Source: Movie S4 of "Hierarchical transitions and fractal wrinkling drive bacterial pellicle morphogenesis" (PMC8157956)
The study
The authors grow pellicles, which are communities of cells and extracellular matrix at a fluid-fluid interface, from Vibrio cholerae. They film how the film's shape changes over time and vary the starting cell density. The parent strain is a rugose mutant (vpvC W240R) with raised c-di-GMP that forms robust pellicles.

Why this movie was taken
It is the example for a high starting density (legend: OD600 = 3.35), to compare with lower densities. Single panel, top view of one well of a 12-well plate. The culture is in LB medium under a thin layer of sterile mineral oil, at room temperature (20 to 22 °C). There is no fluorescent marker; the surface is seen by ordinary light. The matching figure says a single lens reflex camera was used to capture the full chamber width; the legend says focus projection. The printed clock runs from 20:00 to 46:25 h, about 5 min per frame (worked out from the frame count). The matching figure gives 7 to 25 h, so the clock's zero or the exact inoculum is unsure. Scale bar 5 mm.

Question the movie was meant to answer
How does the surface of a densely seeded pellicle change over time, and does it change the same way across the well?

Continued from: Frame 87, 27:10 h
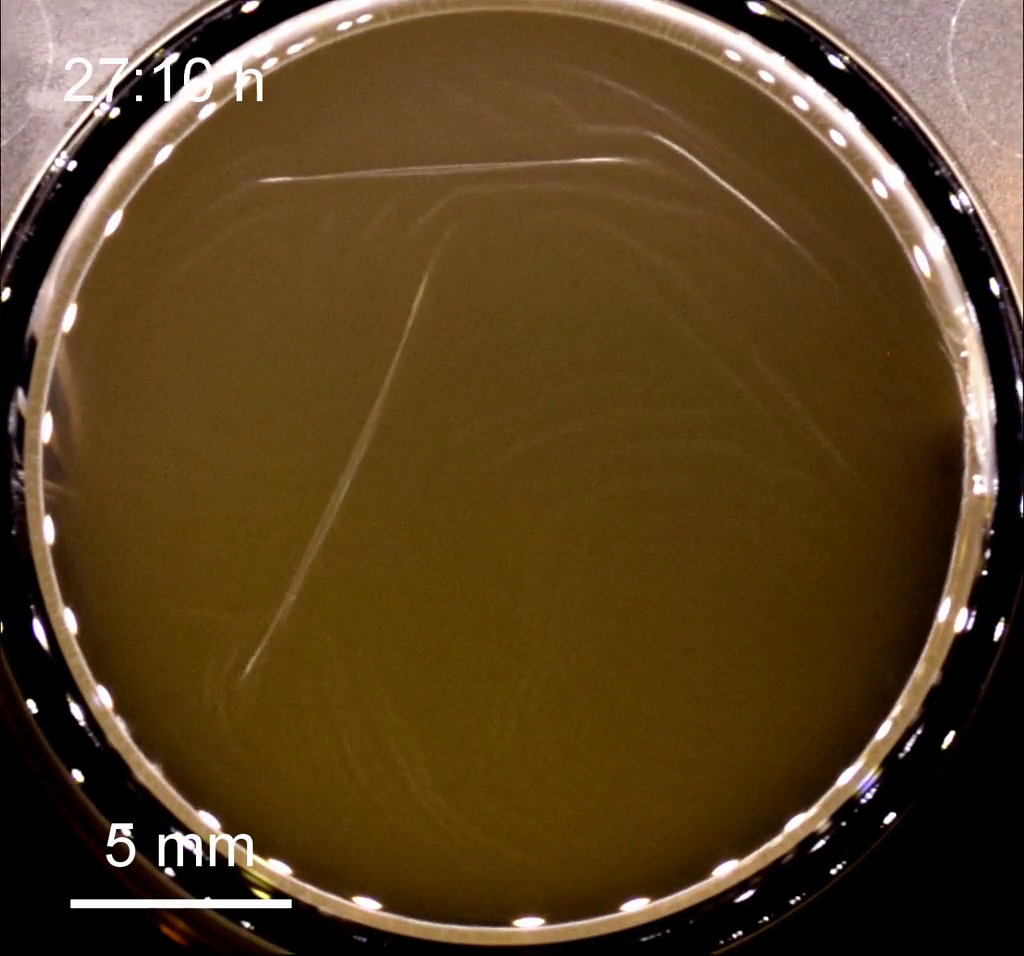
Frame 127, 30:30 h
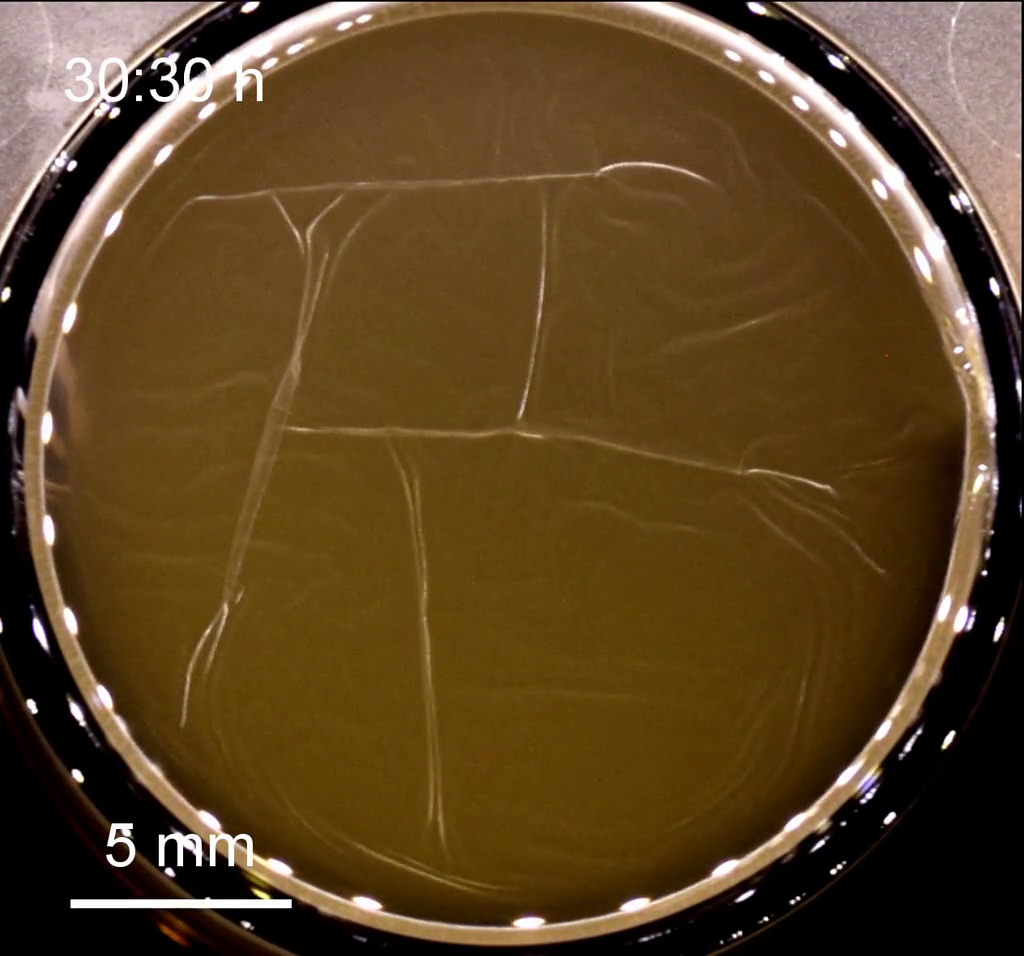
The pellicle locks in place and relieves compression in a second direction, as its folds organise into a connected network. The older long fold moves about 2 mm more toward its nearby wall, slows, and comes to rest at about 29:00 h; only the curved wrinkles in the once smooth half still creep outward, at roughly 0.1 mm per five minutes. Stiffening matrix or the folds themselves may now resist whatever carried the film.

By 28:15 h several close wrinkles cross the middle of the well; by 28:50 h they have condensed into one dominant fold, which joins the older long fold by 29:15 h. Shorter folds then grow nearly at right angles to it, one on each side, and sharpen by 30:30 h into T-shaped junctions. A fold takes up slack only across itself, so continued growth probably leaves compression along its length, which the next folds relieve.

The older fold also widens into two lines and forks at its ends, as if fold tips concentrate stress. Curved wrinkles around other tips suggest the same. A top view cannot show whether fold flanks touch or peel.

The formerly smooth half now carries a long fold, supporting delayed deformation there.

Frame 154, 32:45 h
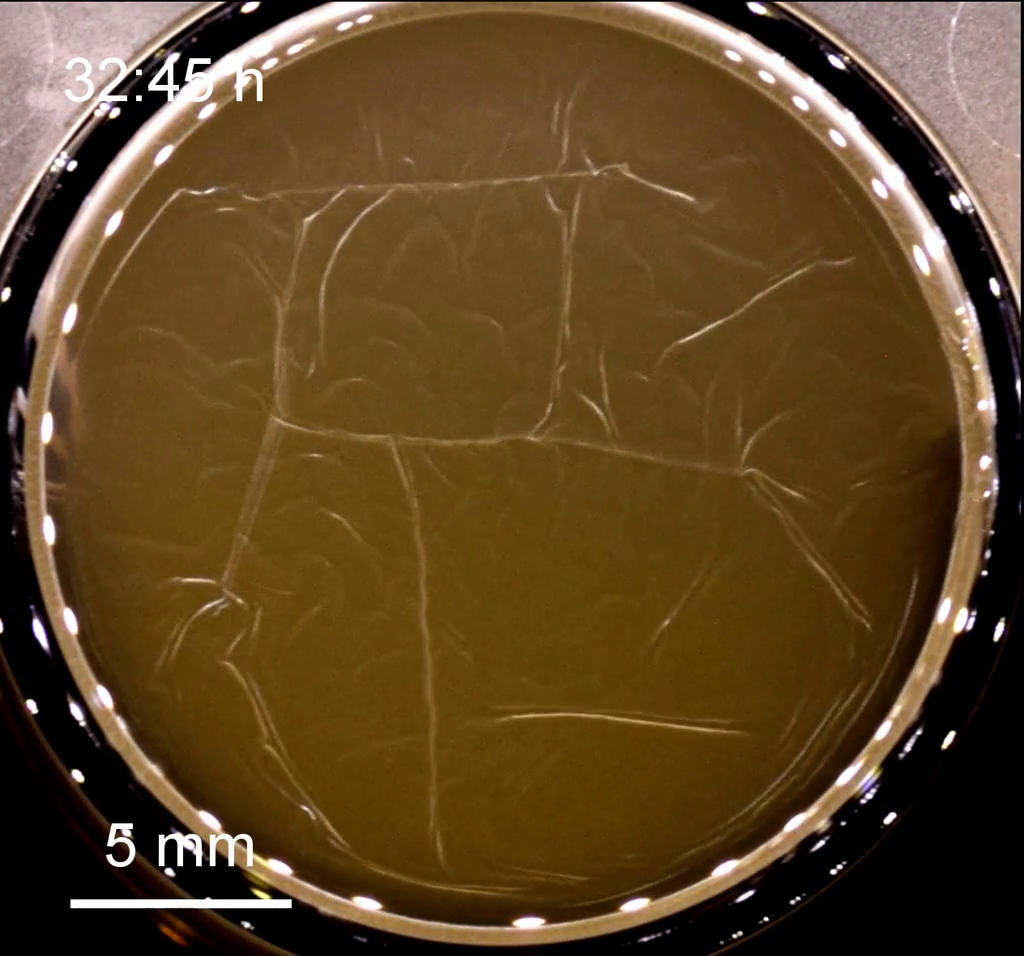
The pellicle's main folds now act as a lasting framework, while continued growth probably forces the compartments between them to buckle. The long folds and most junctions stay nearly in place. New folds about 5 to 6 mm long arise on the side away from the oldest fold: a diagonal one sharpens from a faint wrinkle by 30:50 h, and a cross-fold sharpens in the once smooth half by 30:45 h. This cross-fold is not anchored at first: it swings about 15 degrees by 31:05 h, partly fades, then swings back and settles by about 32:30 h, roughly 1 mm nearer the wall. The sheet there can evidently still shift slack from place to place.

Faint short wrinkles show in the compartments nearest the older folds by about 31:05 h and become curved, with many orientations, by 31:35 h. Once folds have relieved the original directional compression, the remainder is probably closer to equal in all directions. The folds also kink: between 32:00 and 32:20 h, the lower end of the older fold bends into a hook and the diagonal fold loses its straightness. This supports leftover compression along fold length, released abruptly.

One arc near the wall fades by 32:00 h, so shallow wrinkles remain reversible. Deep folds persist, perhaps because matrix adhesion holds their flanks. Deformation stays uneven, with the lower compartment smoothest.

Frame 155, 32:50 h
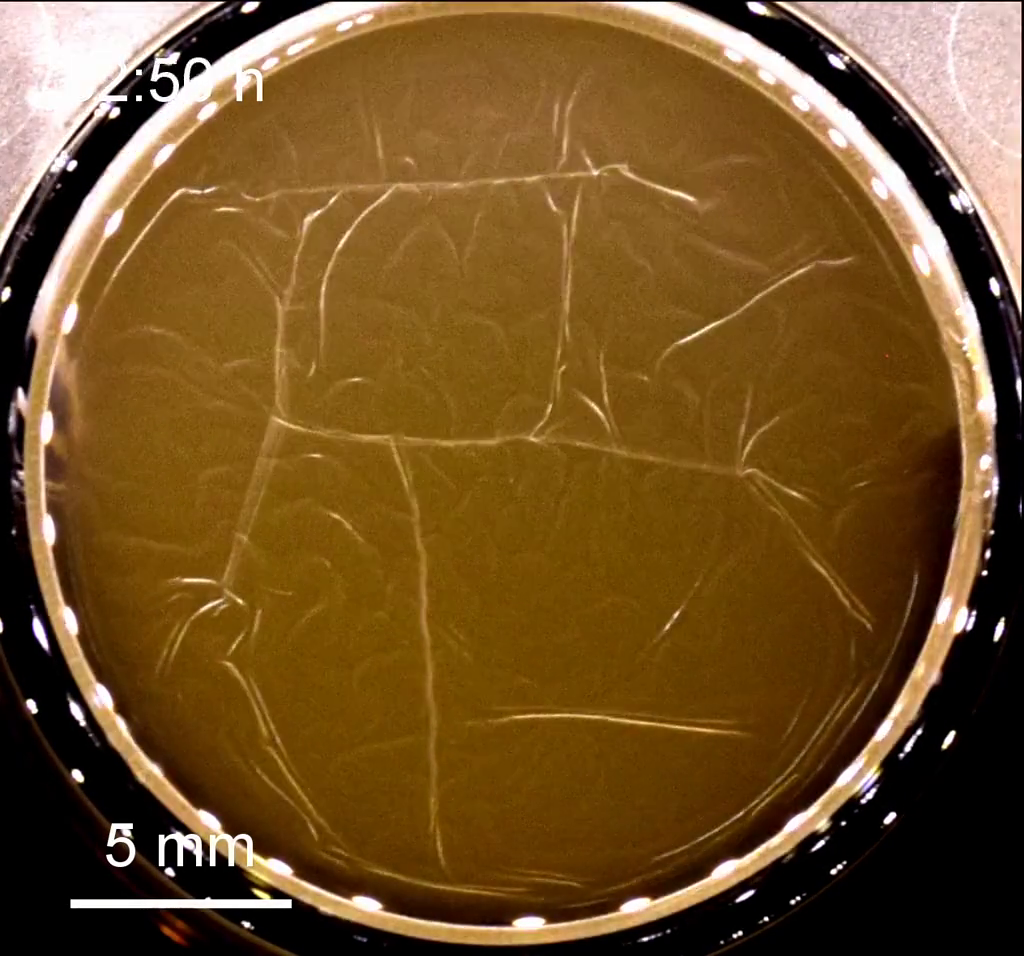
The pellicle's fold network holds its shape over these five minutes, so its cells and matrix are probably loading the sheet gradually rather than releasing stress in another abrupt rearrangement. Every long fold and main junction stays in place. The whole well and the plate outside it brighten together, so the stronger contrast of the small wrinkles does not show that they have deepened.

Small adjustments seem confined to fold ends. Where the long central fold ends near the wall, one short branch tilts by roughly 0.2 mm and reaches the junction more clearly. The fold running from the hook toward the wall now shows a second line beside its lower part, perhaps its other flank or a small new crease. Fold ends probably concentrate stress, so they would be expected to yield first while the rest of the framework stays fixed. These shifts are slight, though, and altered lighting could account for part of them.

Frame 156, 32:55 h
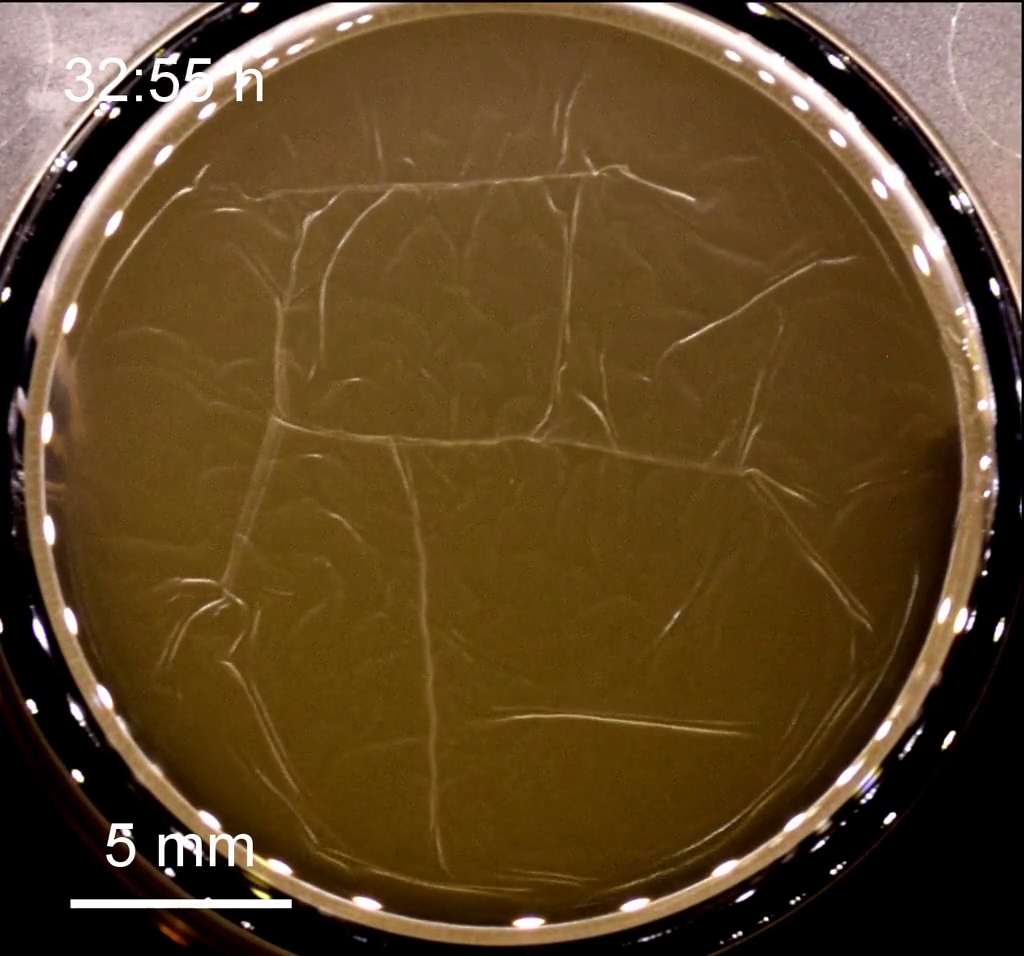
The pellicle releases stored compression locally while most of its fold framework holds. Where the long central fold ends near the wall, two short, diverging branches give way to one fold about 3.5 mm long, roughly double the straighter branch's length. It now reaches toward the diagonal fold, leaving a small spur at its base. Growth cannot add that much material in five minutes, so an already compressed sheet probably buckled suddenly, with slack from the two branches gathered into one fold. The well dims, yet the new fold has a different path, so lighting alone does not explain it. Its steep angle to the central fold again fits relief of compression left along that fold's length.

The oldest long fold also reorganises at one end, where the neighbouring arc loses its hooked link and gains a short outward tip. Below the hook, the second line noted at 32:50 h largely fades, so it was probably not a lasting crease.

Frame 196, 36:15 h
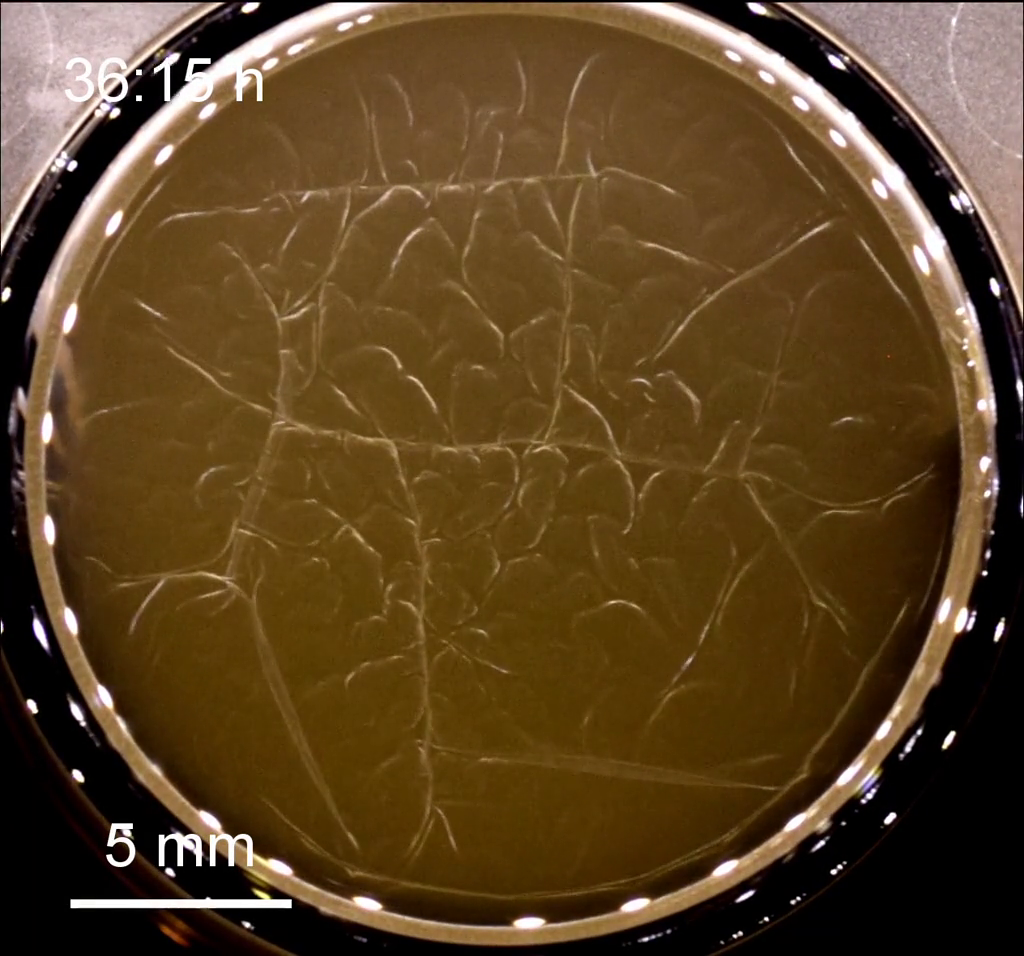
The pellicle is now crowding second-generation folds into the compartments of its lasting framework, probably because cells and matrix keep adding area that the main folds can no longer absorb alone. Short curved folds, mostly 1 to 2 mm long, first sharpen between the two oldest long folds. Below the central fold a few are faintly visible by 33:15 to 33:45 h; they multiply between 34:25 and 35:10 h, then cluster as small side branches along the long fold running toward the wall. Their varied orientations again fit compression that is nearly equal in all directions, and many begin at older folds, probably sites of bending or concentrated stress.

The network also becomes more connected. The hook straightens and joins its neighbour, while the lowest cross-fold shifts about 1 mm toward the wall and reaches the long fold in a T-junction by about 35:10 h. The framework is therefore less fixed than I suggested at 32:45 h. New creases parallel to the wall show compression directed inward there, yet parts of the outer zone stay smooth, so deformation remains uneven.

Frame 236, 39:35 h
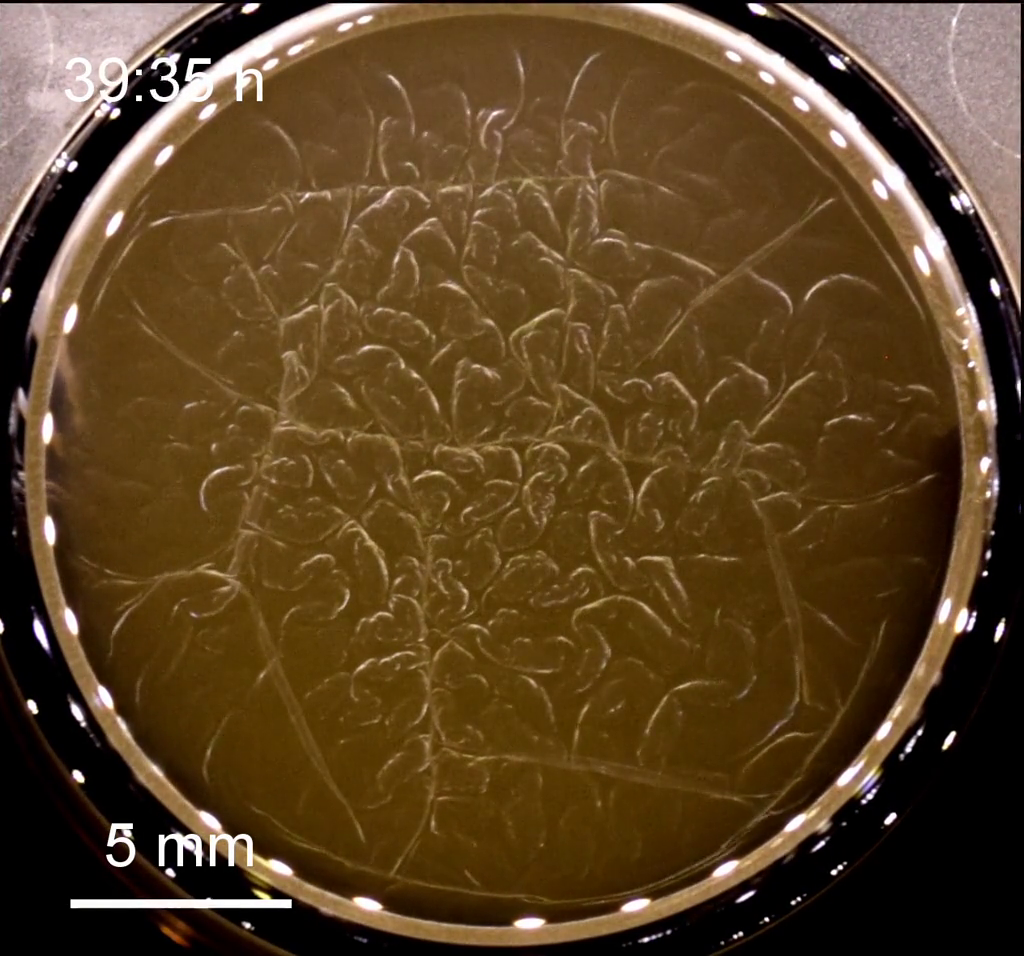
The pellicle now stores its excess area mainly in many short, curled folds, as continued cell division and matrix secretion probably push the compartments beyond what the main folds can absorb. Existing small folds bend into scallops and near-closed loops, mostly 1 to 2 mm across. They crowd gradually around the central fold, then spread toward the wall between 37:55 and 39:35 h. Their curling again fits compression from many directions.

The framework also keeps reorganising. By 36:50 h, the forked fold beyond the central fold's end begins to become a straighter, double-edged fold, which reaches about 5 mm. Meanwhile, a neighbouring diagonal fold over 4 mm long fades by 38:30 h, leaving curved segments. This sheet was probably drawn into nearby folds, so my suggestion that established folds persist holds only for some; others can reopen, and adhesion is unproven.

The centre is now densely folded while the outer zone has sparser, shallower creases, so deformation clearly differs from centre to wall, perhaps because edge attachment limits folding.

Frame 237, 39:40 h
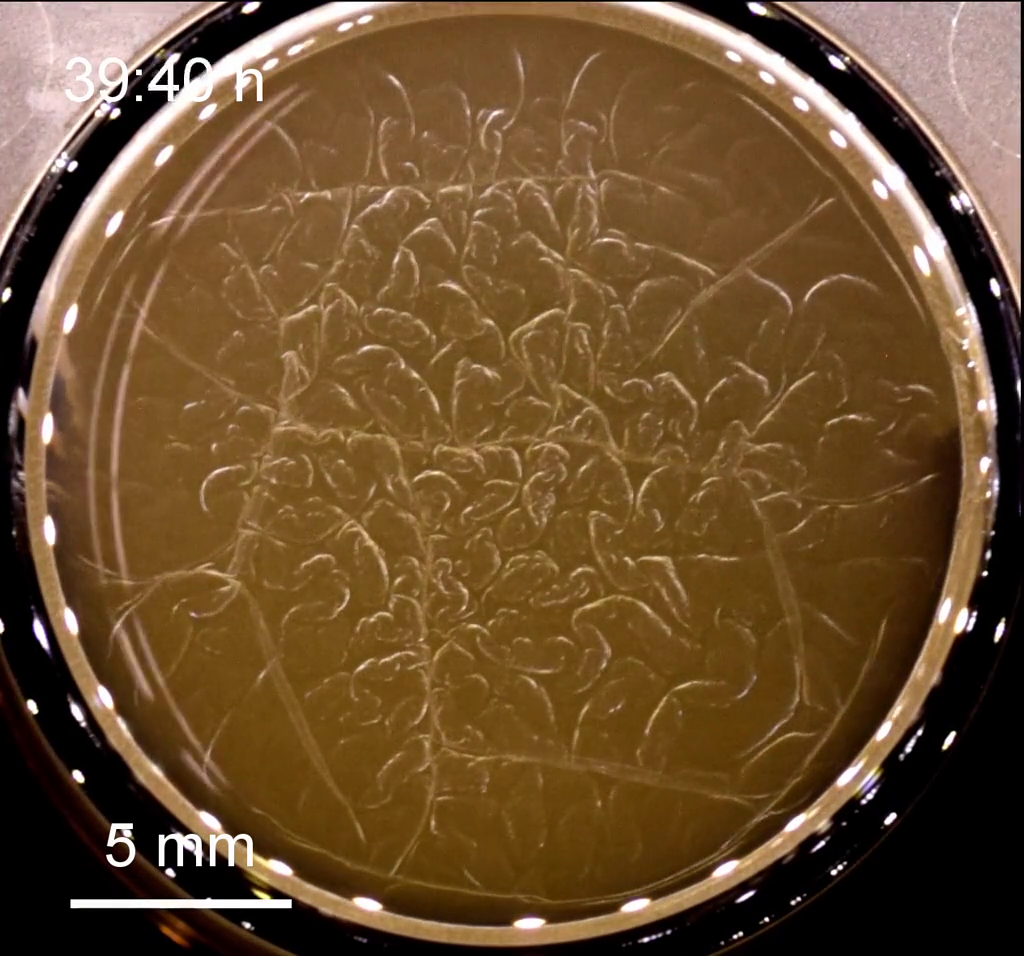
The pellicle probably does little new folding in these five minutes: its long folds, their junctions and the crowded loops of the centre all keep their positions. With growth adding only a little cell mass and matrix over this interval, the sheet is most likely loading gradually and holding its shape between abrupt local releases.

The paired, broken arcs that appear a few millimetres inside the wall are most likely lamp reflections, as at 24:45 h, since they return in nearly the same place as the well brightens and pass across existing folds without displacing them. A sheet this wrinkled should break up such smooth lines, which makes the overlying oil surface their more likely source.

One small real adjustment is possible near the wall, where the curved outer part of a side branch off a long fold looks straighter, by a few tenths of a millimetre at most. This would fit local slippage of slack, but the reflections overlap its tip, so the movement is uncertain.

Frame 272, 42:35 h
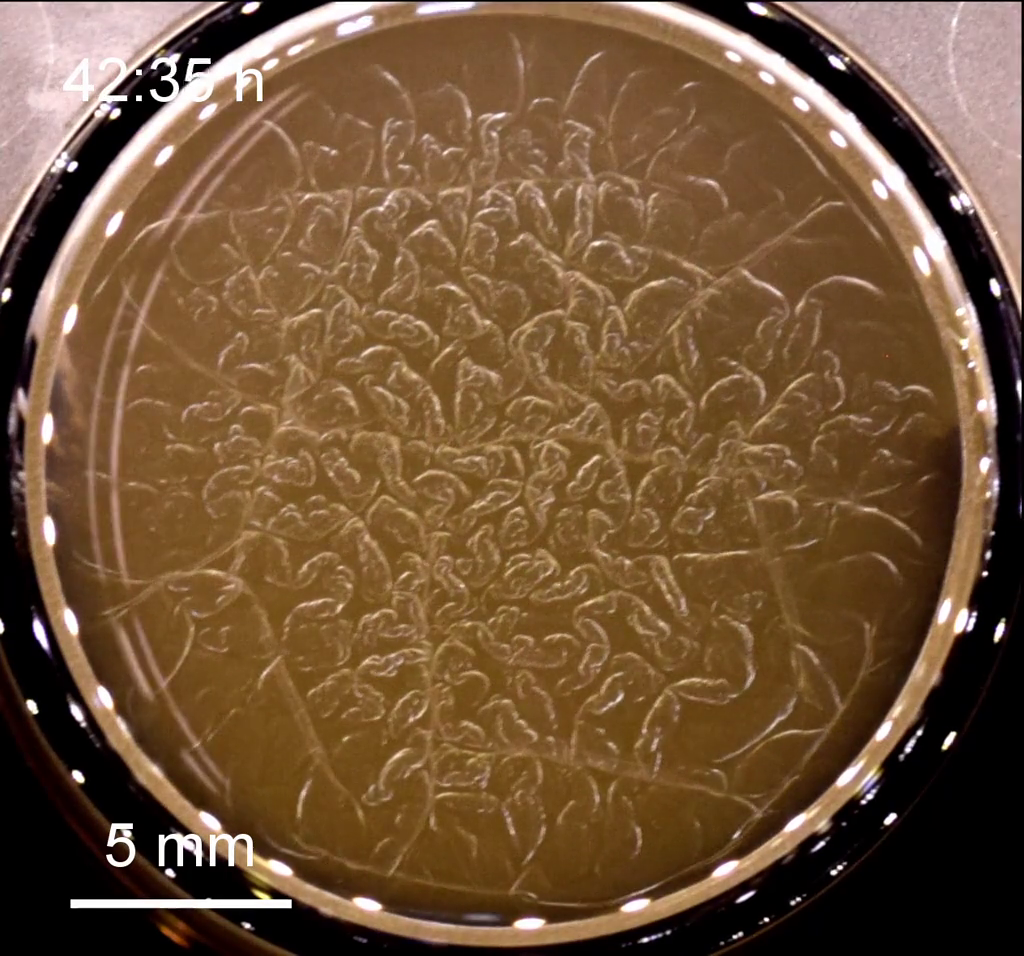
The pellicle keeps packing excess area into small curled folds, and this pattern now spreads outward, probably as growing cells and matrix push more of the sheet past its folding threshold. In the centre, existing loops thicken and turn more convoluted, crowding the gaps until the oldest long folds are hard to trace. Fold spacing stays near 1 to 2 mm, so added material seems to go largely into enlarging and crumpling existing folds.

Toward the wall, new arcs and branches appear gradually. On one flank, the outer ends of two long folds bend until they run nearly along the wall, as expected if compression there is mainly inward. On the opposite flank, a long fold's lower half breaks into curved pieces, so the framework is still being remodelled.

This weakens my 39:35 h suggestion that edge attachment limits folding: the outer zone may simply lag, although it remains sparser. The paired arcs vanish and return with the lighting, confirming reflections.

